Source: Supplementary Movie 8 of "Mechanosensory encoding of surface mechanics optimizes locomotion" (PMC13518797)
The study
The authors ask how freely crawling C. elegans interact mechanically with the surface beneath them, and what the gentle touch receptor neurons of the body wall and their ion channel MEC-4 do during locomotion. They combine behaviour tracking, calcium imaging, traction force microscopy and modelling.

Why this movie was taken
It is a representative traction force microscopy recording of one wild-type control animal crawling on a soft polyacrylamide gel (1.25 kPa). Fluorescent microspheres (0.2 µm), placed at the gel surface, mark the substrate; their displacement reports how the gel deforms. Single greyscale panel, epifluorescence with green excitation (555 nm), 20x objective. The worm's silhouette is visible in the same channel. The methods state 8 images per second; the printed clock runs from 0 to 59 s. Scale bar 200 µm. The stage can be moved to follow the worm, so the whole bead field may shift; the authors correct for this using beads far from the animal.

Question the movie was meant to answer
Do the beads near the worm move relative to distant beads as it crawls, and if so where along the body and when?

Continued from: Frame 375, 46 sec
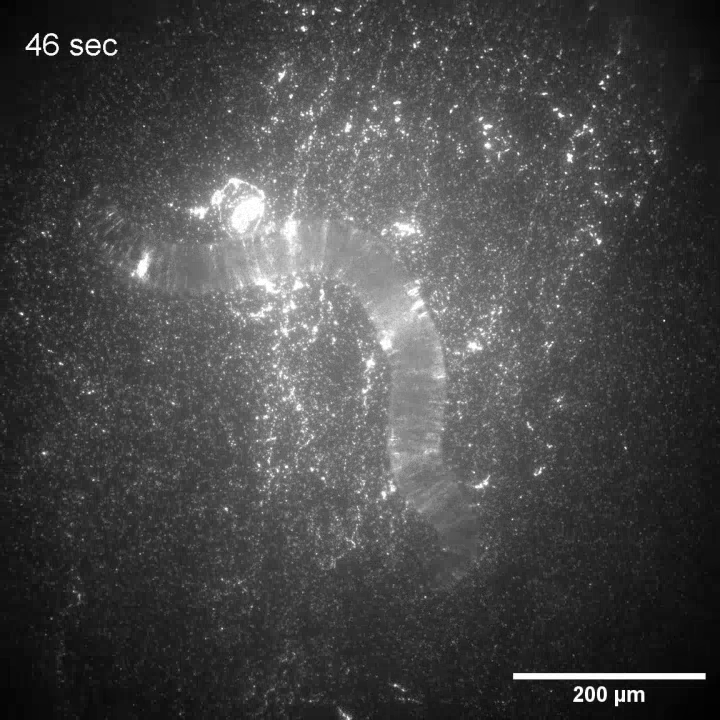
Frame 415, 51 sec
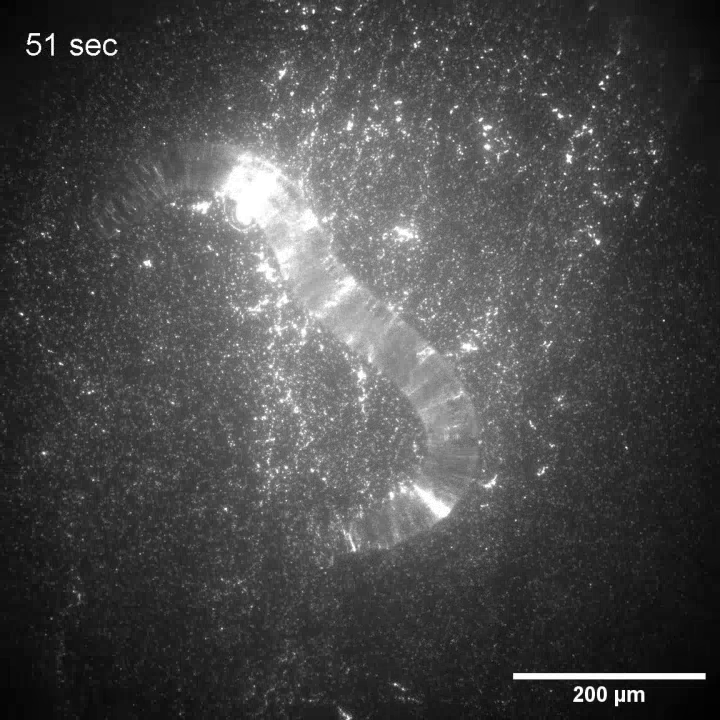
The worm passes its deep bend tailward in two phases. The bend advances at roughly 20 µm/s until about 49 s, then at about 50 µm/s as the tail curls to the opposite side. The slow wave seen earlier was therefore temporary; a recovery of motor drive or an easing of resistance would look alike. The presumed head swings past the bead-coated object, then bends back as the anterior body covers the object, with no reversal of the wave. The head end gains no clear ground.

The gel strains most during the faster phase. Distant beads hold still, while beads beside the arriving rear bulge shift up to about 8 µm outward and those farther away less. Where the bulge has left, on the same flank farther forward, beads move about 6–7 µm toward the animal. On the opposite flank, the mid-body chain moves some 6–10 µm outward, mostly after 50 s, as the body swings toward it, so the gel on both sides of the mid-body is carried the same way. Sideways wall motion thus remains the better predictor of load. The alternation is probably dorsal–ventral, since the worm lies on its side; touch neurons along its gel-facing side would meet opposite shear in neighbouring regions at the same moment.

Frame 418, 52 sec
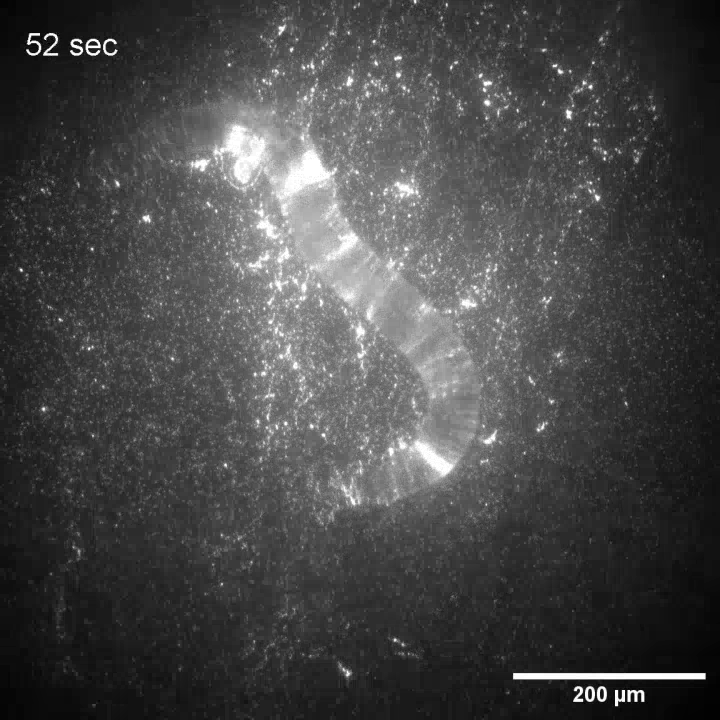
The worm swings its anterior body off the bead-coated object while the mid-body, rear bulge and tail curl nearly keep their shape. Only about 0.4 s has passed, so this is a small fraction of its 5 s cycle. Relative to the gel, the region behind the presumed head moves about 15–20 µm sideways, roughly 40 µm/s, probably as its dorsal and ventral muscles shift their balance to carry the next bend tailward. The object dims as it is uncovered, while a clump on the opposite flank flares once covered, again fitting lensing.

The whole field also shifts about 46 µm, which is stage movement, not crawling. Allowing for this, exposed beads beside the mid-body and rear keep their spacing from distant beads within 2–3 µm, so the gel shows no clear new strain. Beads at the moving flank are too distorted to judge. Sideways motion may load the gel and the overlying touch neurons there, but this brief interval neither confirms nor weakens that idea.

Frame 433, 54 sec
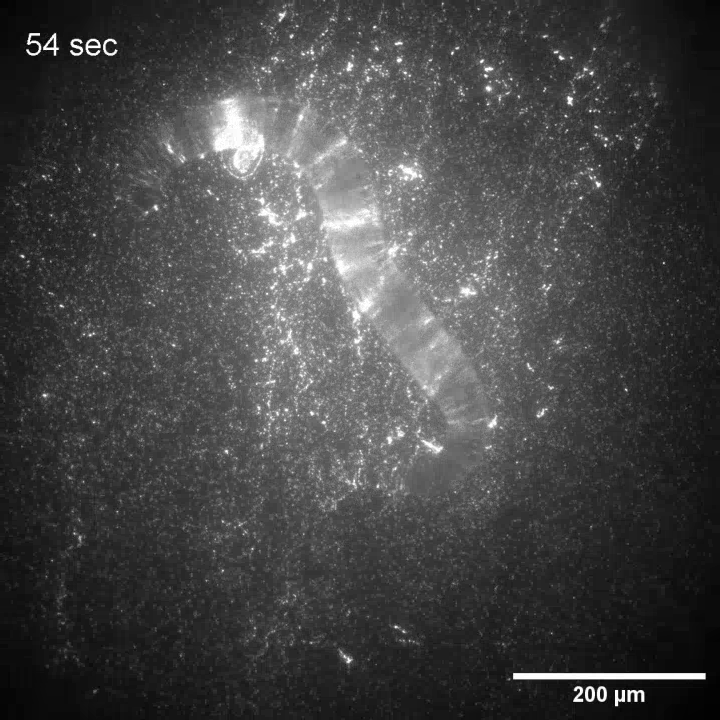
The worm sends the new anterior bend tailward while its presumed head curls farther around the far side of the bead-coated object. The anterior body swings about 35–40 µm sideways, presumably as muscle shortens on the inside of the arch. The rear bend moves tailward at roughly 30 µm/s, and the tail curl withdraws by some 60 µm. That withdrawal could be forward crawling, but an uncurling tail would look similar where illumination is dim.

After an early uniform shift of about 13 µm, distant beads hold still. Beside the anterior bulge, beads not touched by the visible body edge move roughly 5–8 µm outward, so the gel transmits strain beyond the contact zone. On the vacated side of the same region, beads follow by about 4–5 µm toward the animal. Along the rear body both flanks' beads shift about 3–5 µm the opposite way, toward the object's side, as the rear bend moves through. The gel is thus carried with the body wall in alternating zones, one per bend, and touch neurons spanning two zones would experience opposite shear along their length.

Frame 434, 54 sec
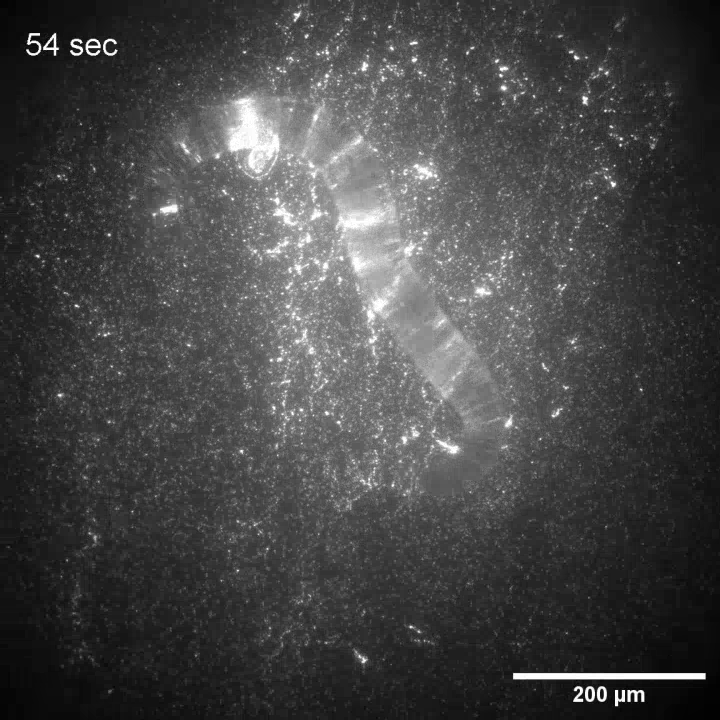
The worm holds nearly the same posture, and its body, the bead-coated object, nearby beads and distant beads all move together by about 16 µm. This is stage movement, not crawling, and it took only a fraction of a second, so the body wave had little time to advance.

The one local change is at the presumed head: a bead clump beside its tip brightens and widens into a short band, while the arch behind keeps its shape. The tip has probably curled a few micrometres farther onto the clump and now lenses it, which would continue the head bend and show no withdrawal, although a small focus change could contribute.

After subtracting the stage shift, exposed beads beside the anterior bulge, mid-body and rear bend hold within about 2 µm. The gel therefore shows neither recoil nor clear new strain, so any load on the skin over the touch neurons is probably being held briefly, not renewed.

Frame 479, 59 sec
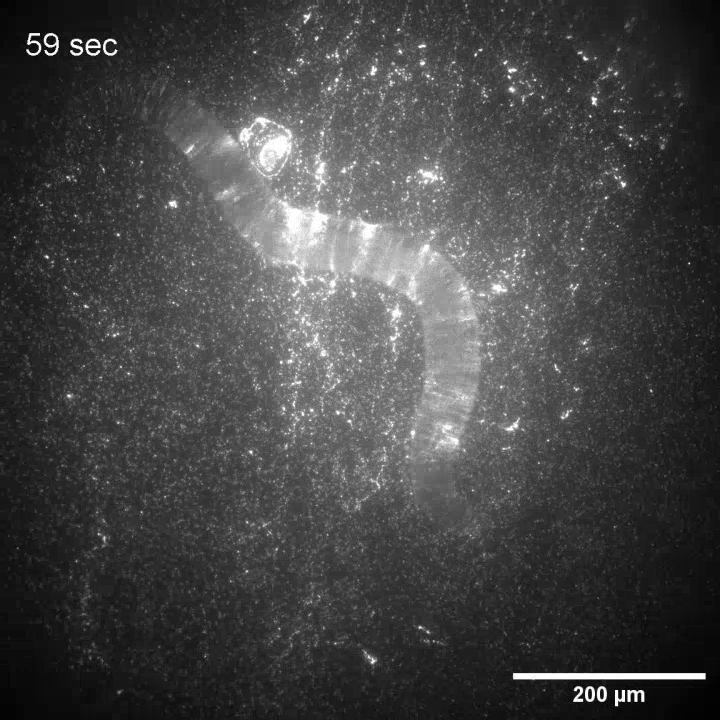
The worm completes another full head swing and passes the deep bend down its body at roughly 40–50 µm/s, near its usual wave speed. The presumed head sweeps over and off the bead-coated object by 57 s, then bends to the opposite side and extends past it by 59 s. The earlier tail bend leaves as a new bulge reaches the rear, without visible wave reversal. The same object still lies beside the anterior body, so slip continues to limit progress.

After subtracting an early uniform shift of about 9 µm, beads yield beside the moving flanks. A clump outside the arriving bulge shifts about 9 µm outward, mostly after 57 s, while one farther out barely moves. Where the opposite flank withdraws, the mid-body chain moves 10–15 µm toward the animal, probably by elastic recoil or adhesive drag. Crawling therefore strains the gel locally and in passing pulses. These forces could load the touch neurons, but MEC-4 activity is not shown here.

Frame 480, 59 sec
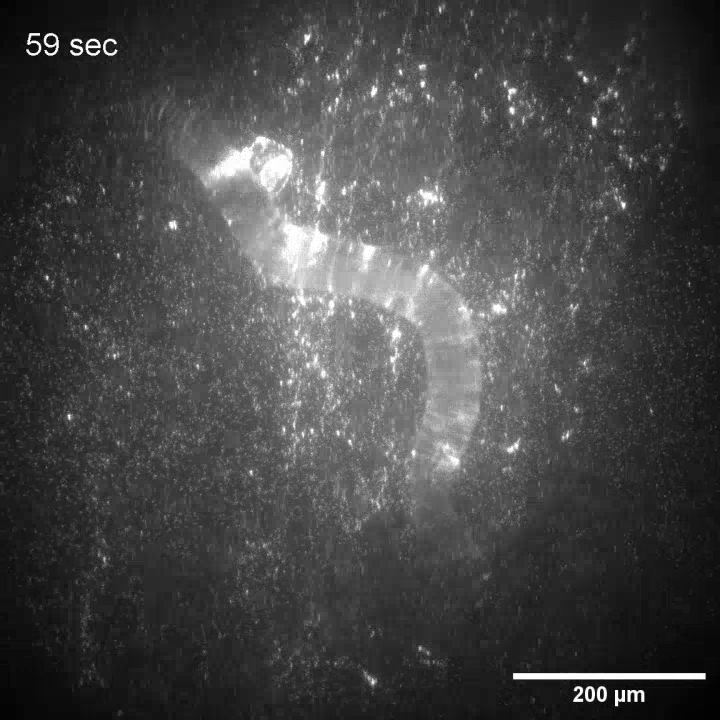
The worm begins another head swing, back toward the bead-coated object, while the bends behind keep their shape. The clock still reads 59 s, so less than a second has passed, and the body wave had little time to move tailward. Relative to the gel, the region behind the presumed head moves about 15–20 µm sideways, probably as muscle on the object's side starts to shorten. A bright band appears where this region overlaps the object's edge, as expected if the body lenses it.

The worm, object and all exposed beads also share a shift of about 22 µm, with slight smearing, so this is stage movement, not crawling. After subtracting it, the mid-body chain and the clumps beside the rear bulge keep their spacing from distant beads within about 2 µm. The gel neither recoils nor visibly yields there, consistent with strain changing mainly where the wall moves. Beads at the swinging head are too distorted to test whether the skin there is loaded.

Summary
*C. elegans* crawls by sending alternating dorsal and ventral muscle contraction along a pressurised body; grip between cuticle and surface turns the moving bends into thrust. After a brief reversal of the wave at about 2.4–4.6 s, the worm kept a head-to-tail wave, taking the strongly swinging end as the head. One cycle took about 5 s early on, with bends travelling at about 70 µm/s; later ones ran at 30–50 µm/s, slowing to about 20 µm/s in the hook at 25–28 s and again between 41 and 49 s. Deep head bends broke the rhythm from about 24 s onward and were passed tailward. The worm gained almost no ground in the first 24 s; by 60 s its middle and rear had moved only about 65–80 µm toward the head side, so most of the wave slipped. The body wall carried the gel surface with it: beads on both flanks moved the way the body between them swung, and moved back when it swung back, as an elastic surface would. Such pulses could shear the skin over the touch receptor neurons, but the movie shows neither their activity nor MEC-4.

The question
Yes: beads near the worm move relative to distant beads throughout the crawl. Over seconds they shift typically 2–4 µm beside the body and up to about 8–13 µm, falling to about 2–3 µm at 100–140 µm from the midline and about 1 µm or less beyond. Shifts occur along the anterior body, mid-body and rear, in zones of alternating direction that follow the bends. Within a zone, beads ahead of the moving wall are pushed outward and beads behind it are drawn inward. The direction of sideways wall motion predicts the shift better than convexity does. Shifts were smallest when the body moved little, as in the about 1 s after 36 s. The shifts near 34, 36, 52, 54 and late 59 s are mainly stage movement. Beads under the body are distorted, the head and tail are poorly resolved, and no worm-free reference was seen, so forces and absolute strain remain unmeasured.

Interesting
First, the worm keeps up its wave while gaining little ground, about 1 µm/s on average. Weak cuticle grip on soft or wet gel could explain this; I am fairly sure of the slip, but not of its cause. Vary gel stiffness and surface moisture, and measure wave speed against advance.

Second, the gel is drawn inward behind a departing flank as well as pushed outward ahead of an advancing one. A body that only pressed sideways would not need to pull, so adhesion, a liquid film or friction beneath the worm probably drags the gel. Because a crawling worm lies on its left or right side, this shear probably falls on the lateral touch neurons of the gel-facing side, with opposite directions in neighbouring bends. I am confident of the bead pattern and only moderately of the mechanism. Compute traction maps against an unloaded reference, with simultaneous calcium imaging of the gel-facing and upper touch neurons.

Third, the presumed head repeatedly sweeps over the bead-coated object without a clear reversal. The worm may habituate, touch too gently or ignore self-generated contact. My confidence is low, since head contact is inferred from overlap and the object could be an egg or debris. Compare reversal rates with the object present and absent, in wild-type and touch-defective animals.

